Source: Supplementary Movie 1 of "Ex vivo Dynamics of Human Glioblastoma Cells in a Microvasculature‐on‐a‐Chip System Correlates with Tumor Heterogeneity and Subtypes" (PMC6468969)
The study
The authors grow human endothelial cells (HUVECs) in fibrin gel inside a microfluidic chip to form microvessels, and use the chip to study how patient-derived glioblastoma cells behave near vessels. The gel sits in a central chamber between two medium channels, separated from each by a row of triangular microposts.

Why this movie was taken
It is part of the basic testing of the engineered microvessels. A suspension of 10 µm fluorescent polystyrene beads (red) was put into the upper channel of a 3-day-old chip. Green is GFP in the HUVECs. The single view spans the gel chamber, with the upper channel at the top, the lower channel at the bottom and the microposts as dark triangles. The printed clock runs from 0.00 to 9.25 s; 38 frames, so about 0.25 s apart. The scale bar is unlabelled; it is probably 100 µm, as in the matching figure panel. The text does not say whether tumour cells are also in this chip; none are labelled here.

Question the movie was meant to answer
Are the microvessels open to the medium channels and perfusable, and how do the beads behave in the network?

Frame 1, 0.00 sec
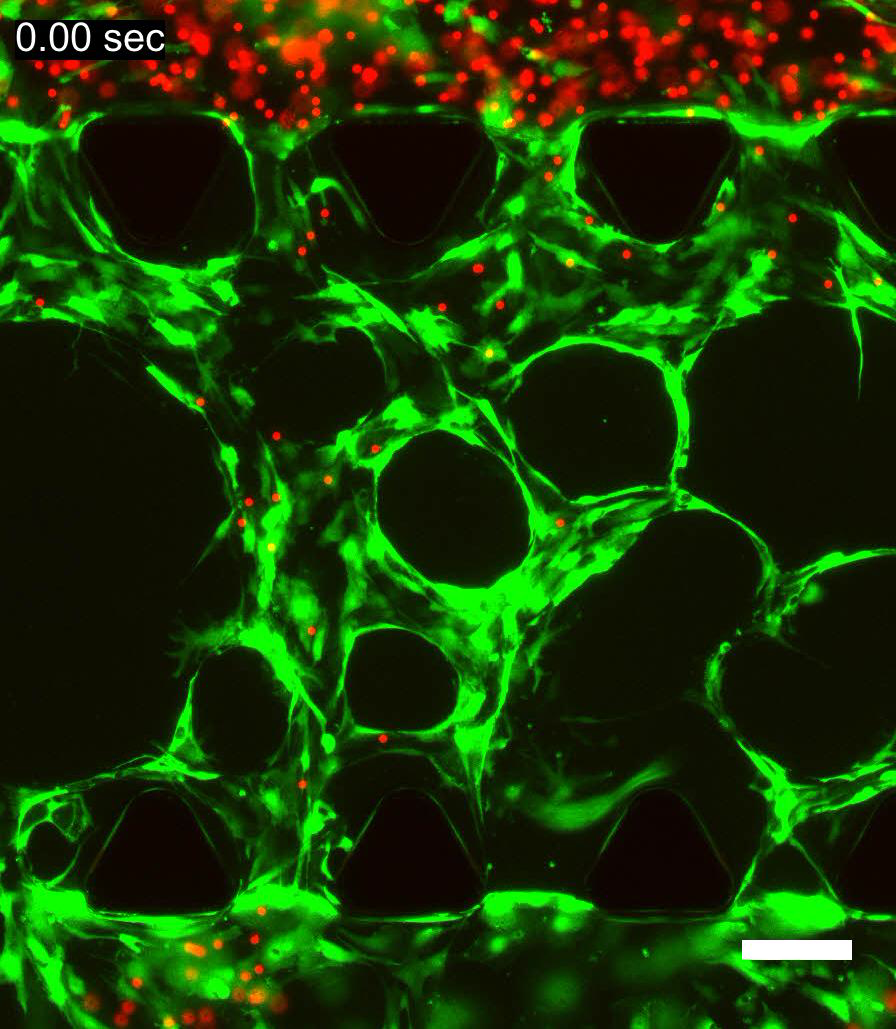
The HUVECs have built a branching, apparently hollow network through the fibrin by day 3, and it is probably already carrying fluid. In such gels, endothelial cells generally join into cords, open lumens and remodel the surrounding matrix. Here GFP-bright cells form broad, merged vessels below the upper posts and narrower branches deeper in. They curve around rounded, cell-poor islands that are probably remaining fibrin. Endothelium also spans the gaps between posts, where lumens would have to open into the channels.

The beads test those openings. At 10 µm they are slightly larger than a red blood cell, rigid and far wider than typical fibrin pores, so they should travel only through continuous lumens, pushed by any pressure difference between the channels.

Beads crowd the upper channel, while scattered ones lie between the endothelial walls, down the left-central vessels and into a lower gap; the fibrin islands hold essentially none. More beads sit in the lower channel, mainly beneath that gap, suggesting that some crossed before the clock started. The thin right-hand branches contain none, so they may be narrow, closed or simply poorly fed. One still image cannot separate flowing beads from lodged ones; the coming frames must show that.

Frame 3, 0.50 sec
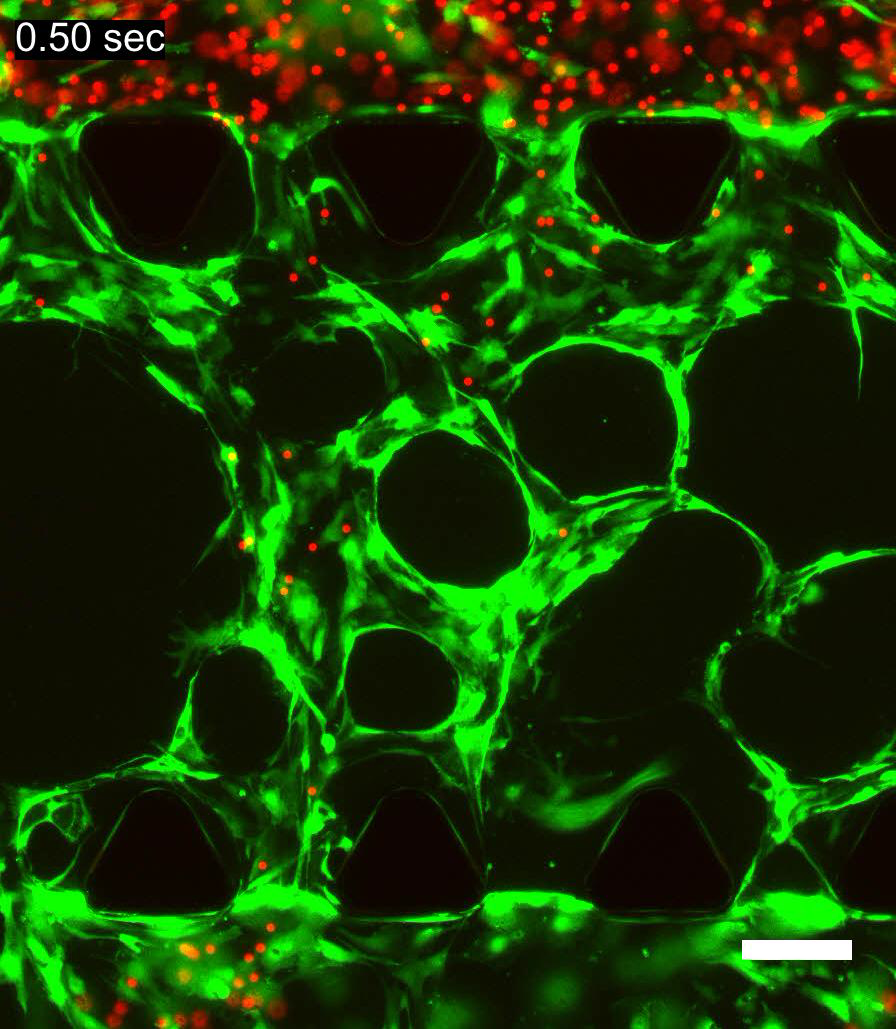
The network is perfused: medium flows through connected lumens from the upper channel to the lower, carrying the beads, so most of those in the first frame were in transit, not lodged. Within half a second new beads enter between the upper posts, others stream down the left-central vessel, and a few reach the lower gap. The endothelium itself holds still, and diffusion of 10 µm beads would be negligible, so a pressure difference, probably from unequal medium levels, must be driving them.

The lower gap has a second supply. One bead starts beneath the right-hand of the two lower islands, in the slender passage between that island and the lower post, and slides sideways about 27 then 58 µm per quarter second into the gap (if the bar is 100 µm). So a lumen also runs round that island from the central side of the network.

Speeds vary with route. Beads in the left-central vessel cover about 60–75 µm over the half second, while those along its left wall cover only about 20–35 µm, as expected from wall drag or a slower side path. Beads below the right-hand upper posts drift sideways toward the centre, suggesting poor outlets on that side. One bead in the branch between the central islands barely creeps, and two near the upper posts stay put, probably trapped or adherent. The thin right-hand branches remain bead-free.

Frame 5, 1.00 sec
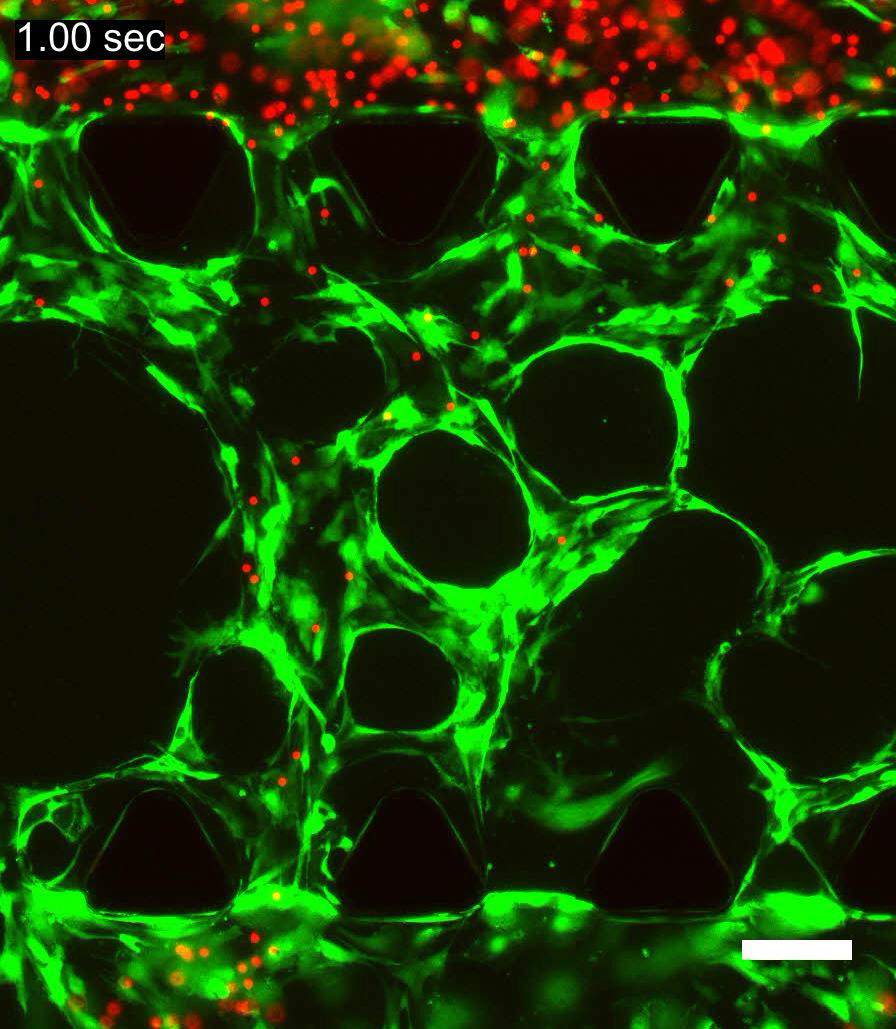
The microvessels are acting as linked flow resistances: much of the inflow converges on the left-central vessel, and its calibre sets bead speed. Most beads below the two right-hand upper gaps drift down and toward the centre, about 15–40 µm in this half second nearer the main vessel but only about 5–20 µm farther out (if the bar is 100 µm). Beads skirting the central island then turn into the left-central vessel, the fastest covering roughly 75 µm.

Just above the neck between the two lower islands, a pair advances about 50 µm in the first quarter second, then apparently passes through, reappearing more than 100 µm farther down. A bead already past the neck slows as it exits the lower gap. This is what conserved volume flow predicts where endothelium narrows a lumen and then widens again.

Sluggish beads in the same vessel probably sit near walls or touch endothelium. The bead between the central islands moves only a few micrometres, so that branch carries little flow, through a narrow outlet or nearly equal pressures at its ends. Endothelium is unchanged.

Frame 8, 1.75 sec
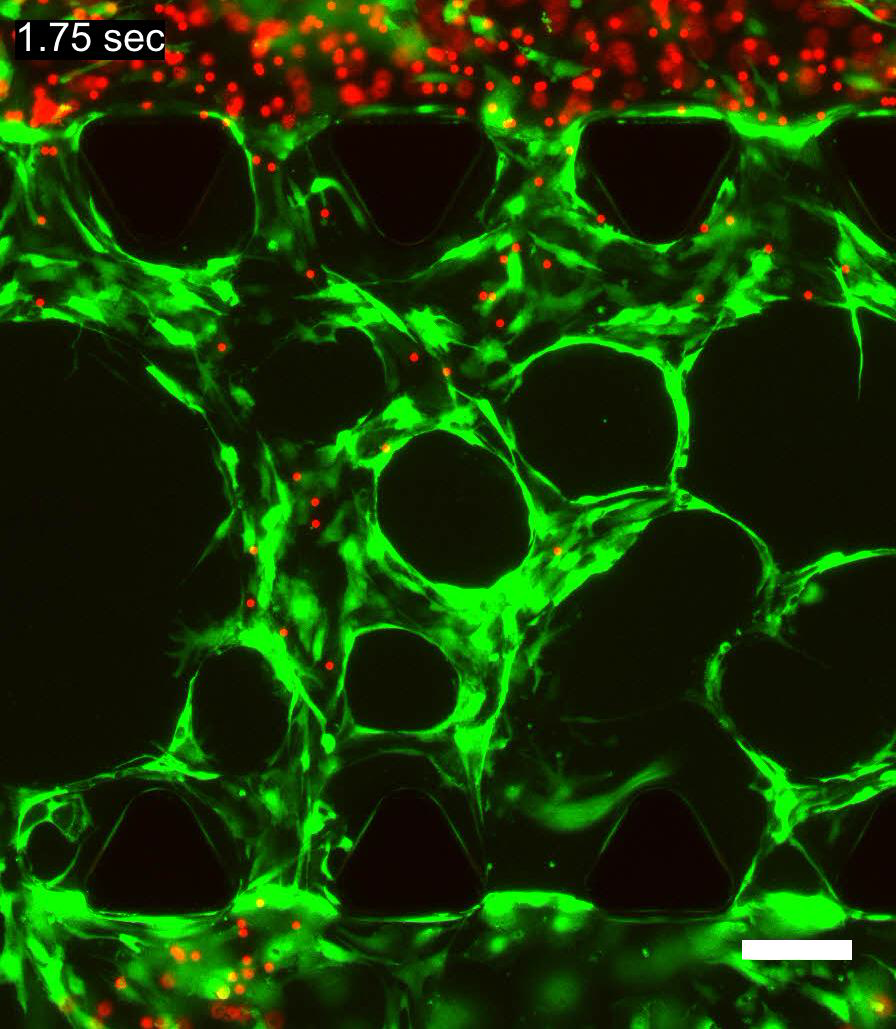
The left-central vessel is fed by at least two converging endothelial routes, and the neck empties quickly into the lower channel. One bead from just above the neck reaches the lower gap in this interval, roughly 250 µm away (if the bar is 100 µm). Upstream transport is far slower: another bead descends along the outer side of the small upper-left island, about 20 µm per quarter second.

Beads using the other route, between that island and the central one, jump about 50–80 µm per quarter second through the passage, then slow to 25–35 µm as it opens into the wider vessel. A different bead there speeds up again toward the neck. Such repeated acceleration and braking supports calibre-set speed.

The pair that left the neck decelerates into the lower channel, so the outlet is open. A left-wall bead slips around the endothelial cord toward the main stream. Several beads near the upper posts remain essentially fixed, and the one between the central islands still creeps. The endothelium shows no visible change.

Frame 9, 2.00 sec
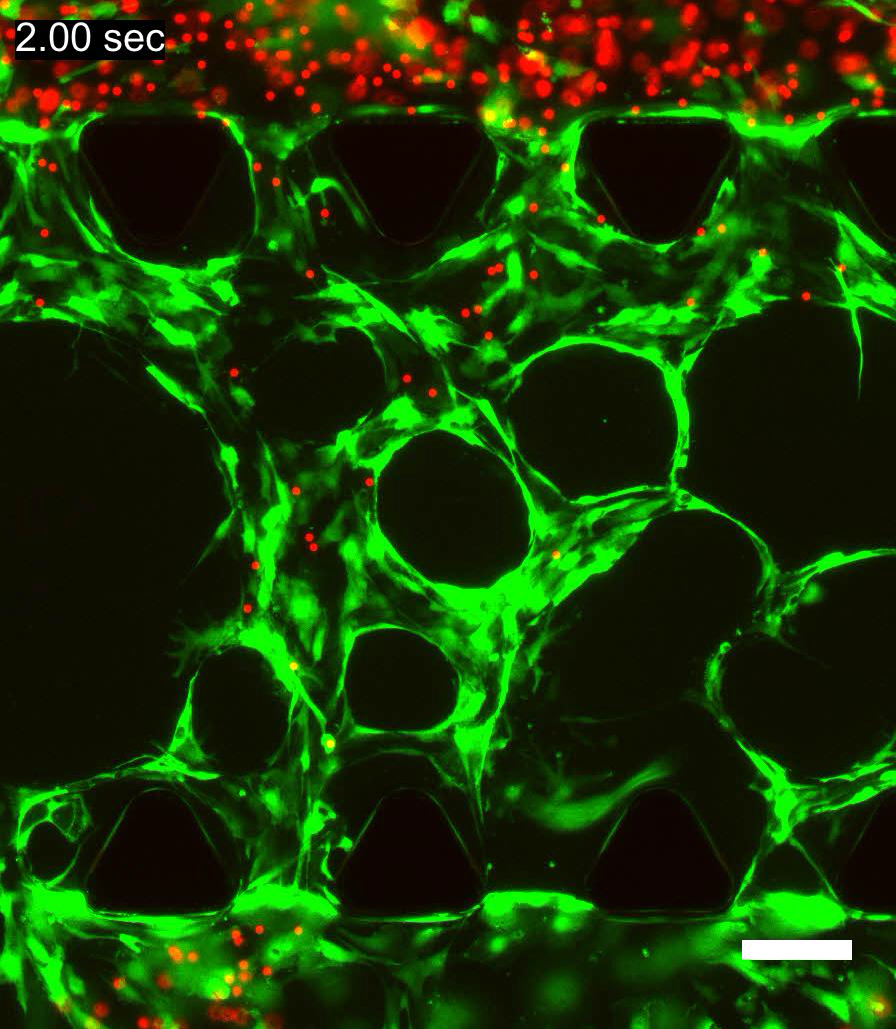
Flow is gathering from across the inflow bed into the neck between the two lower islands, as expected if the endothelium has built several feeders to one main outlet. Below the right-hand upper posts, beads farthest from the main vessel drift only about 2–9 µm in this quarter second (if the bar is 100 µm), whereas those nearer the centre cover 15–25 µm. Two then approach the passage beside the central island at about 20 µm, and one leaving it covers roughly 33 µm.

The bead that slipped around the endothelial cord now moves about 30 µm toward the neck, supporting a side path that rejoins the main stream. A bead already in the neck travels about 70 µm, the fastest step here, while one at the outlet makes only about 24 µm.

The leftmost upper gap is also open, with beads advancing 11–15 µm. Stationary beads and the endothelium are unchanged.

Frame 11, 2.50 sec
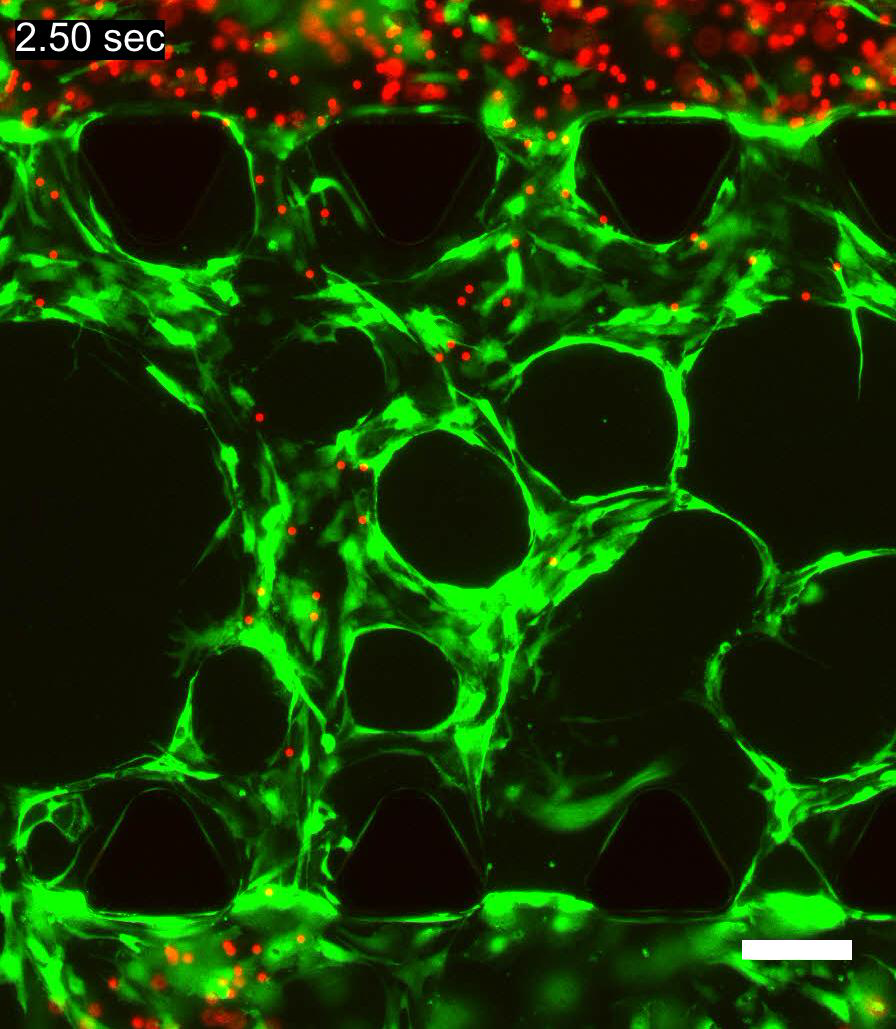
The endothelium forms roofed conduits, not walls between open gaps: beads travel straight across bright HUVEC areas without stopping, so these cells probably lie in the lumen floor or roof. A pair passes over bright cells in the passage beside the central island and speeds up from about 40 to 55 µm per quarter second (if the bar is 100 µm). Of three beads queuing upstream, two make about 19–25 µm and the third 13–15. Another reaches the bright endothelial band at the lower channel mouth, where a lumen must lie above or below those cells.

That bead covered about 90 µm leaving the neck, then about 55 µm in the wider gap. A second, which came from the left-wall side path, takes the neck's left side at about 45 then 34 µm, so speed also varies across the lumen, as expected with wall drag.

The leftmost upper gap keeps feeding slowly. The branch between the central islands still creeps, several beads near the upper posts remain fixed, and the endothelium is unchanged.

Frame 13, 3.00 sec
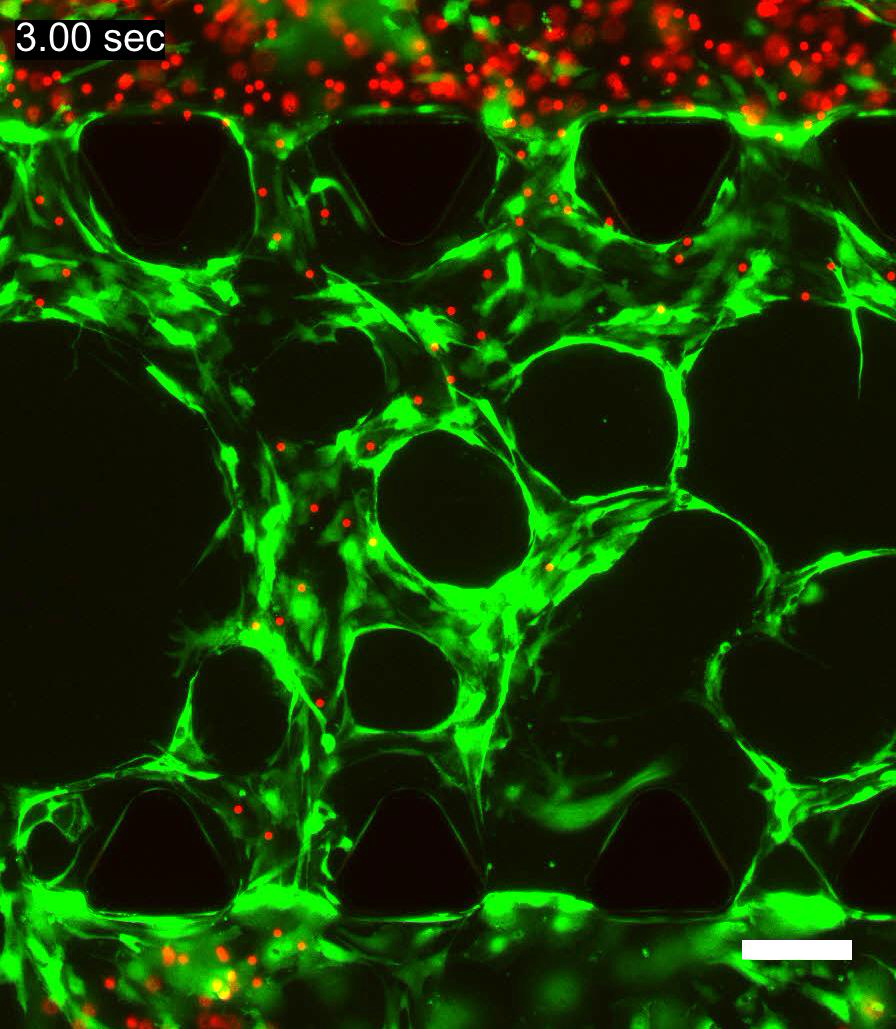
The network keeps running as a laminar flow bed in which position within a lumen, as well as calibre, sets a bead's speed. The three beads upstream of the passage beside the central island were not blocked. They separate as the lumen funnels: the leader covers about 35 then 67 µm per quarter second (if the bar is 100 µm), the second 24 then 34, and the third only 13 each time, probably slowed by nearby endothelium.

The pair above the neck splits likewise, the leader covering about 98 then 110 µm, similar to the pair that shot through the neck earlier, while its partner goes from 35 to 62. A bead already on the outlet's left side brakes from 48 to 22 µm.

On the cord above the lower-left island, a bead almost stops (about 4–5 µm) while another passes it, suggesting near-stagnant flow or wall contact. The second upper gap admits another bead slowly. The endothelium and the creeping central branch are unchanged.

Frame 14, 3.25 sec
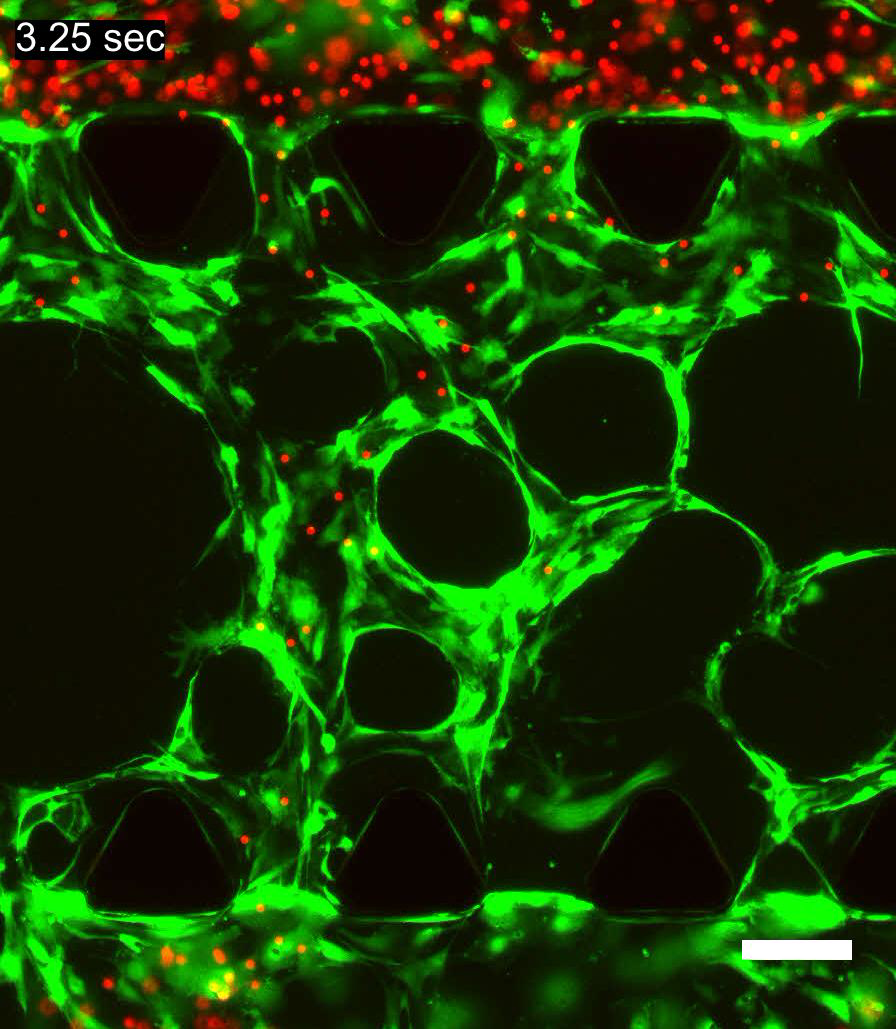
The endothelium is setting local speed: successive beads take much the same steps at the same places. In the passage beside the central island, the second of the three queued beads now covers about 68 µm (if the bar is 100 µm), up from 34 and matching the leader's earlier jump, while that leader slows to about 54 as the lumen opens. So much of the earlier spread was beads reaching the constriction in turn. The third still makes only about 14 µm and a bead alongside overtakes it at about 28, so lateral or depth position, or wall contact, also matters.

The neck shows the same repetition: the trailing partner travels about 96 µm through it, while its leader brakes from 110 to about 66 at the lower channel mouth.

The third upper gap admits a bead at about 35 µm, but one beside the post-lining endothelium moves only about 5. Right-hand beads barely drift, and the endothelium, trapped beads and creeping central branch are unchanged.

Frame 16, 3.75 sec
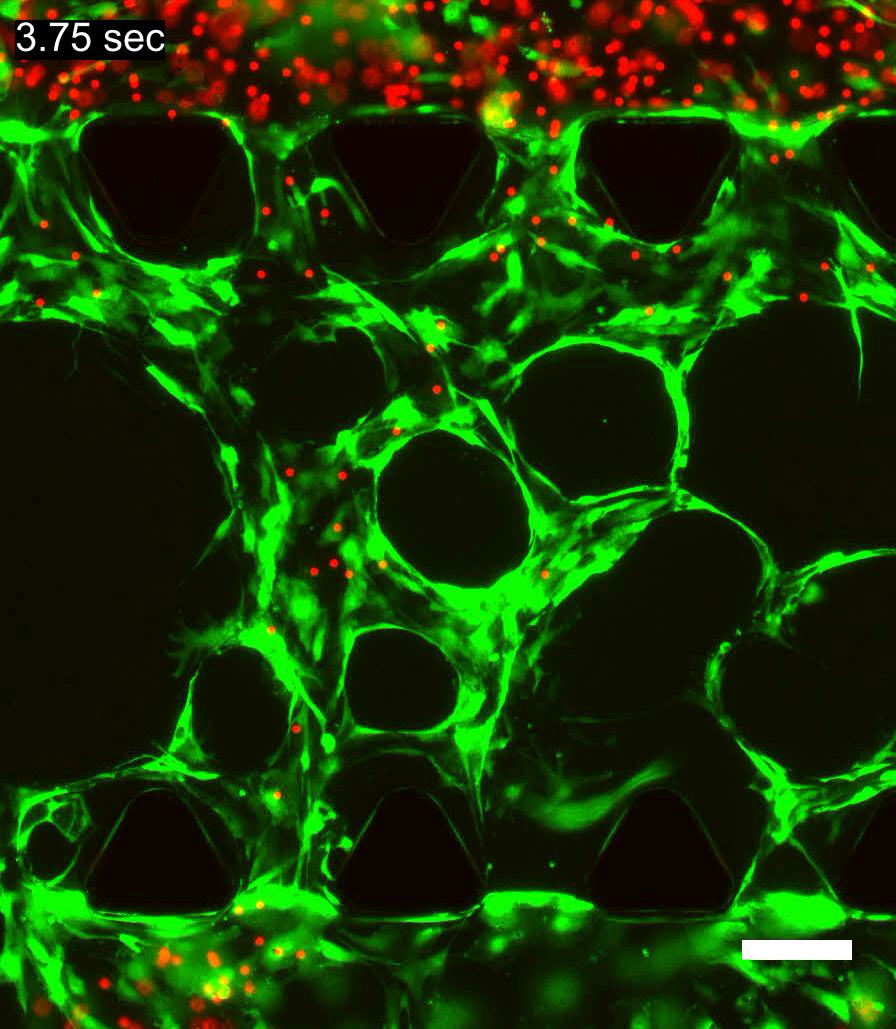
The network is sustaining steady, unclogged flow, with the endothelial passages imposing nearly the same speeds on each new bead. The bead that overtook the laggard in the passage beside the central island covers about 51 then 65 µm per quarter second (if the bar is 100 µm), close to its predecessors' peak of 67–68. The laggard goes from about 18 to 36 as it enters, so it was not held by the endothelium; it probably rode a slow streamline into the constriction.

Below the passage, the second queued bead brakes to about 45 then 27 µm. The next pair has entered the neck, and beads reaching the lower mouth slow again.

Inflow remains two-sided: beads from the leftmost gap and under the third upper post move sideways toward the centre, about 23–27 µm over the half second. Beads touching or near the cord above the lower-left island still creep at about 5 µm per quarter second, as does the central branch. The endothelium and trapped beads are unchanged.

